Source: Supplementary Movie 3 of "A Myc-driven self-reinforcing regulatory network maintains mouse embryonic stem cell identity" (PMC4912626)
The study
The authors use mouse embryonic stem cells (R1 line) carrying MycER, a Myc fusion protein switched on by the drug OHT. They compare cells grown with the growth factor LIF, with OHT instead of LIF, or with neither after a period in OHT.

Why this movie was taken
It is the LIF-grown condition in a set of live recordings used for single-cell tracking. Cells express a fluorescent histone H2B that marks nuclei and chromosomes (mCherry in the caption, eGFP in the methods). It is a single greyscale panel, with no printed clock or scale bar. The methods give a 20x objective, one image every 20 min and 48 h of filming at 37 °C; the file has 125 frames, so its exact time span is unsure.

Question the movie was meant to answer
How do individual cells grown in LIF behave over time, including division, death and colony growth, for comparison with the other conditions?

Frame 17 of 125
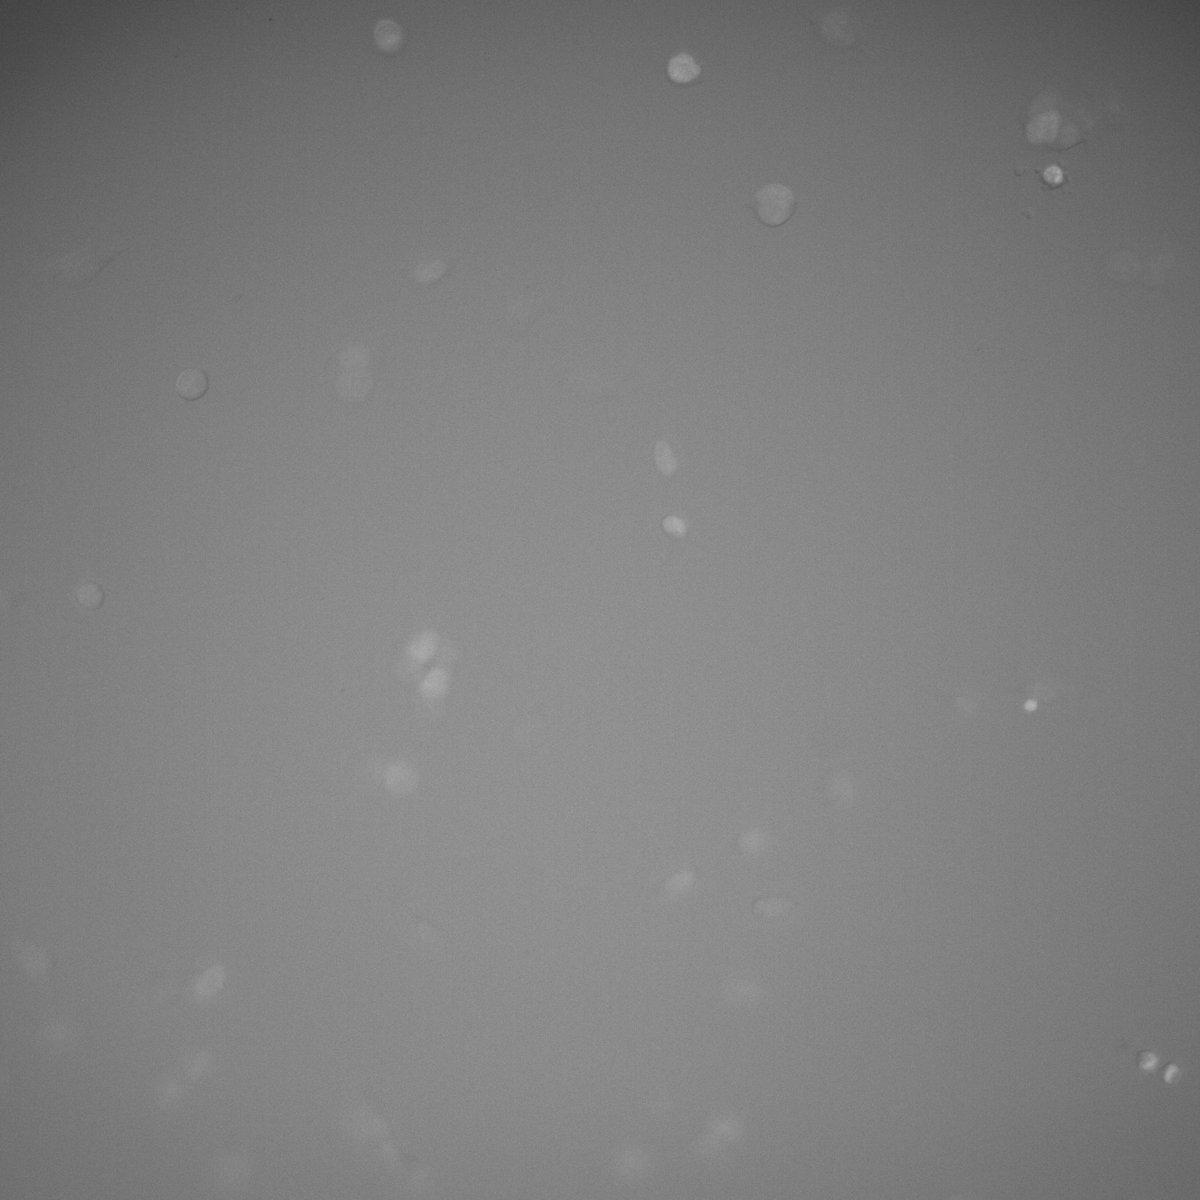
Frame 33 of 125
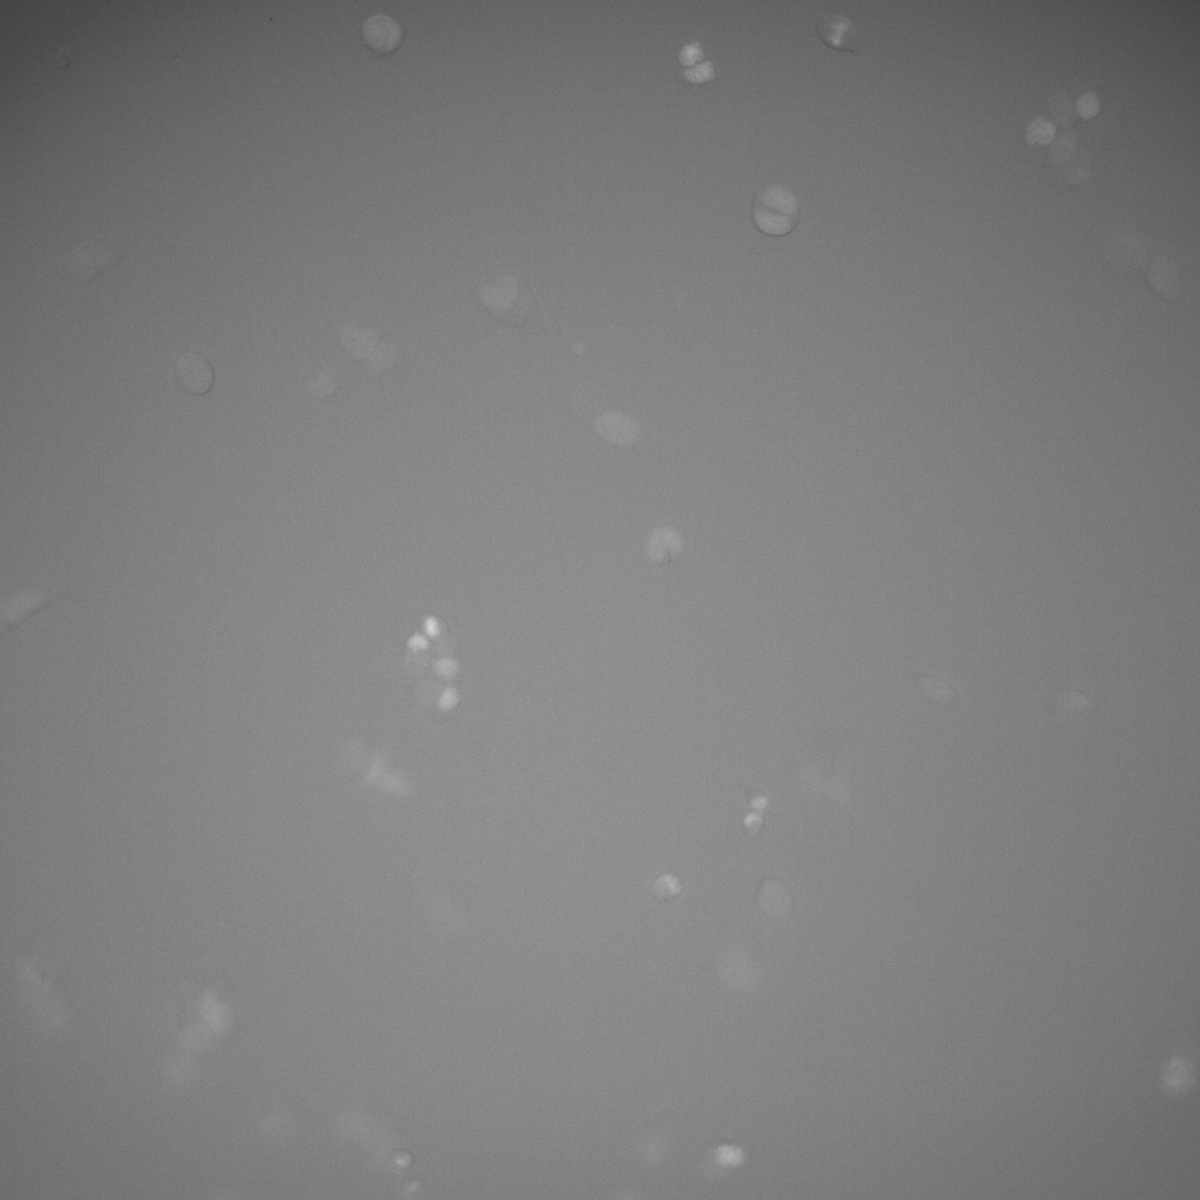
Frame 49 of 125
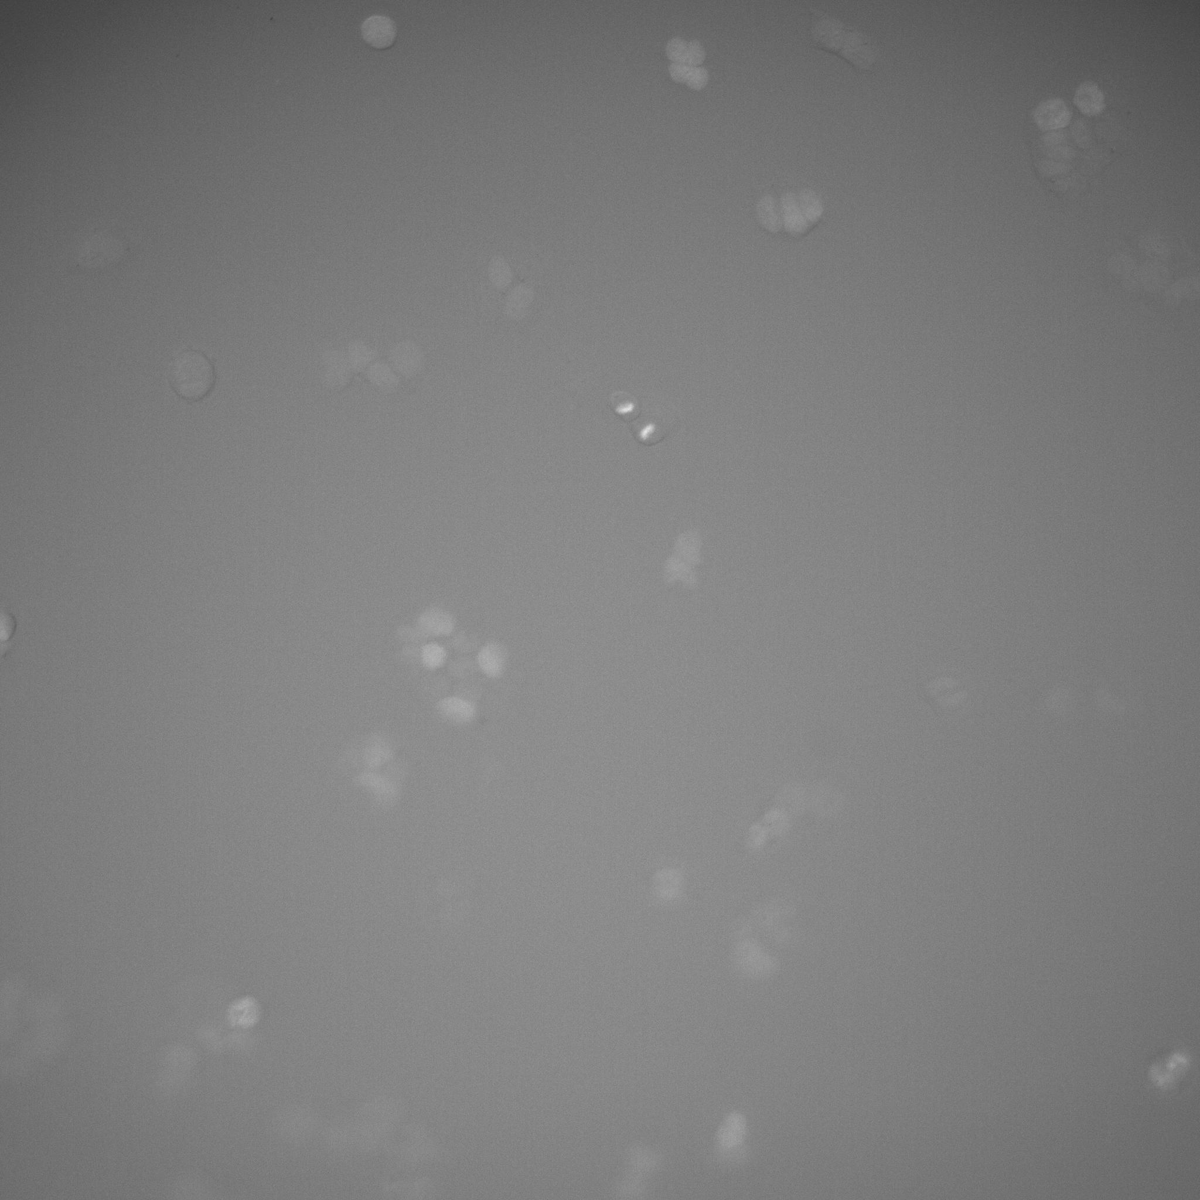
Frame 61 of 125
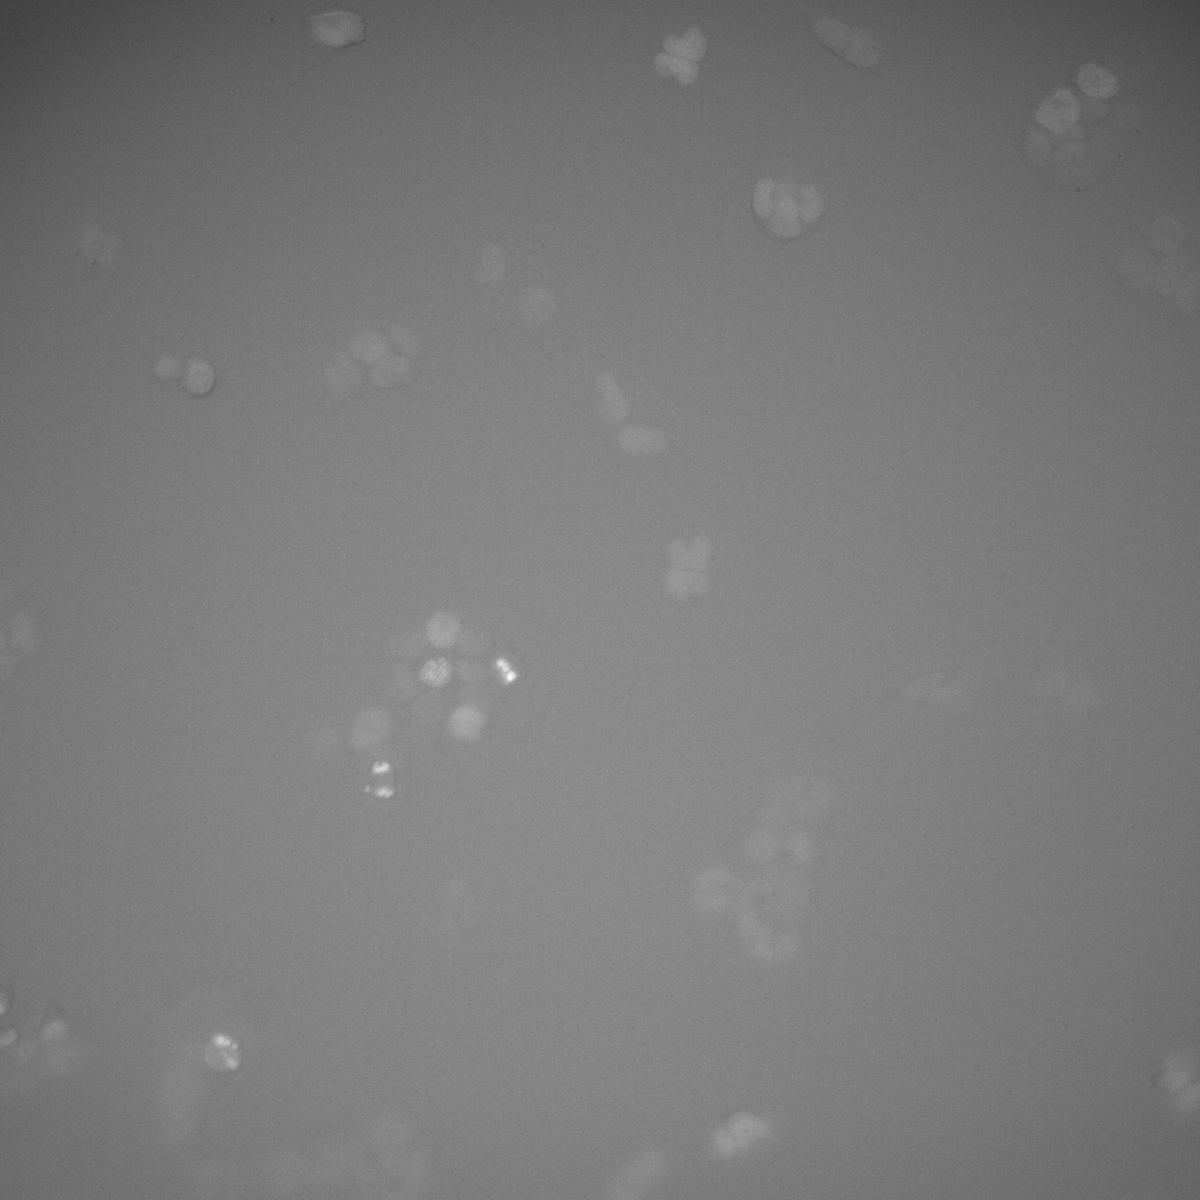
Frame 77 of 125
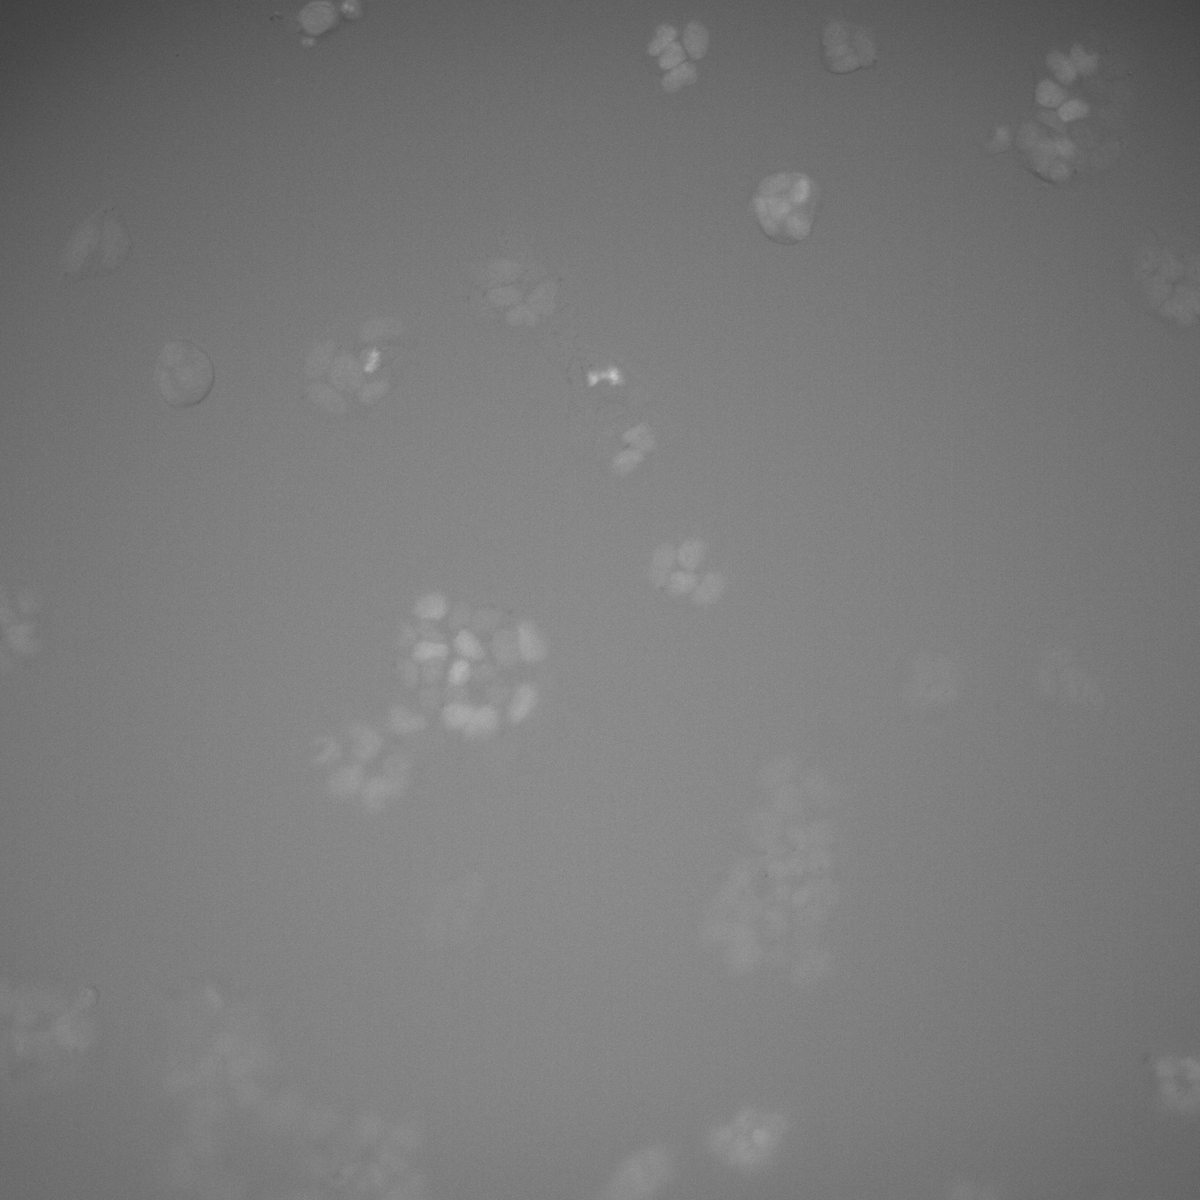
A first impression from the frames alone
Two sisters of one division seem to found colonies of opposite form, one loose and one compact. Seen: a single isolated cell divides at frame 14 and its daughters move apart. The upper daughter's nucleus is already elongated at frames 17-25, while the lower one is rounder. The lower daughter divides near frame 43 and gives a tight four-cell, then roughly eight-cell cluster. The upper divides at frame 49 and gives spaced cells with indented nuclei that form part of a loose chain. Inference: adhesion or motility state diverged at or soon after one division and was then inherited for several generations, so colony form here is not only a founder difference. The notes describe both forms but do not link them to sisters. Local substrate differences are the main alternative, and both branches were tracked by position only.

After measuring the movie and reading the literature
Loose sister colony contains faintly labelled, unrelated cells
Two sister stem cells gave an open and a tight group, but in this one pair the open group also holds offspring of an unrelated, barely visible cell, so it cannot show that the sisters inherited different behaviour.

The main limit comes first. What caused the open form is not settled: this is one sister pair, and my own test of the cause came out against a simple answer. What can be said is that the first reader's evidence for inheritance fails, because the open colony is not one sister's clone.

The lineage itself holds. The founder divides at frames 13-14, the sisters part, and both branches can be followed without a visible swap. The upper nucleus is at first elongated, and at the four-cell stage its bright descendants are wider apart, 45 against 33 pixels at frame 88, with four nuclei each.

With the display gain raised, a faint cell is seen dividing at frame 4, before the bright founder. The upper sister closes on one of its daughters from 136 to 42 pixels between frames 14 and 36; the lower sister stays 161-178 pixels away. The faint cell then divides, and its daughters round up again around frames 72-73. After the glow of bright nuclei is fitted and removed, faint signal is found at the marked places in 12 of 12 frames tested, at 3.6-9.2 standard deviations; round the lower cluster the highest values are 2.5-4.5, so the weakest marks, at frames 64 and 94, are not decisive.

Do the faint cells explain the spacing? Counting them shortens neighbour distance, but two randomly placed points do nearly as well (p = 0.24 and 0.32). That effect is therefore unproven.

The difference in spacing does not last: 26-34 against 27-31 pixels at frames 114-122, though the upper outline stays open. Sisters parted in 3 of 15 tracked divisions here and 4 of 13 in Movie 1. Open against compact forms lasted in 2 of those 3 pairs and 0 of 4. In both positive pairs the open sister had joined the same faint lineage, while two sisters that joined ordinary neighbours gave compact groups. Contact with a stranger is thus not enough; that lineage may itself be loose, or the substrate there may differ. In Movie 1 an elongated sister rejoined its twin in a ball, and a chain became a ball, so form can change.

The paper plots division timing only. Joining of non-sister cells and mixed colonies are reported in human stem cells. What remains is one mouse example and a caution, drawn from this colony: bright nuclei alone did not reveal that it was mixed.

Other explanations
1. Intrinsic motility/adhesion state differing between the sisters (about 15%). For: the upper nucleus is elongated and moving from frame 16, before contact; its outline stays open; solidity is lower at 82-94. Against: elongation gone by 36; spacing converges by 114-122; in Movie 1 an elongated sister rejoined its sister and they made a ball (frames 41-105), a short chain became a ball (46-100), and in the main movie the separated pair at (1007,696) made two similar small clusters.
2. Local substrate (about 10%). For: the chain region may simply favour spreading. Against: no visible edge; not tested and not excluded. The passage found on time-lapse does not state the coating.
3. Chance form of a small group (about 10%). One pair, four nuclei per branch.
Excluded as far as the images allow: a swap between labelled branches, and dim objects being only glow from bright nuclei.

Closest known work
Nearest: PMC4110749 (opened, passages), human ES time-lapse. Same: cells gain contact by dividing beside a sister or migrating to a non-sister, and at high plating density most colonies after 12 h were of mixed lineage. Differs: human cells, concern with survival; in the passages read, no sister colony form and no dim label. Left as new: one worked example in mouse ES cells where a dim lineage makes a mixed colony look like one sister's clone.
PMC6814789 (opened, passages): models loss of clonality as human ES colonies merge; no sister lineages.
PMC5833898 (opened, abstract and passages): mouse ES sisters are more alike than non-sisters in division time, and in Nanog-GFP in maintenance medium; no colony form in what I read.
PMC5428844 and PMC1762325: search abstracts only.

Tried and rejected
Swap between labelled cells: rejected. Bright-nucleus glow as the source of the dim signal: rejected by a fitted control. Claim that dim nuclei account for the spacing: tested and not supported beyond random points, so narrowed. Segmentation miscounts touching nuclei at frames 58-68 and those values are not used. The first five-movie sister scan gave no output and was replaced by a two-movie scan. Not run: directed-migration statistics (two approaches are too few), a blinded score of colony form, substrate and marker tests (need new experiments). Searches on mixed mouse ES colonies and uneven H2B gave no closer paper.

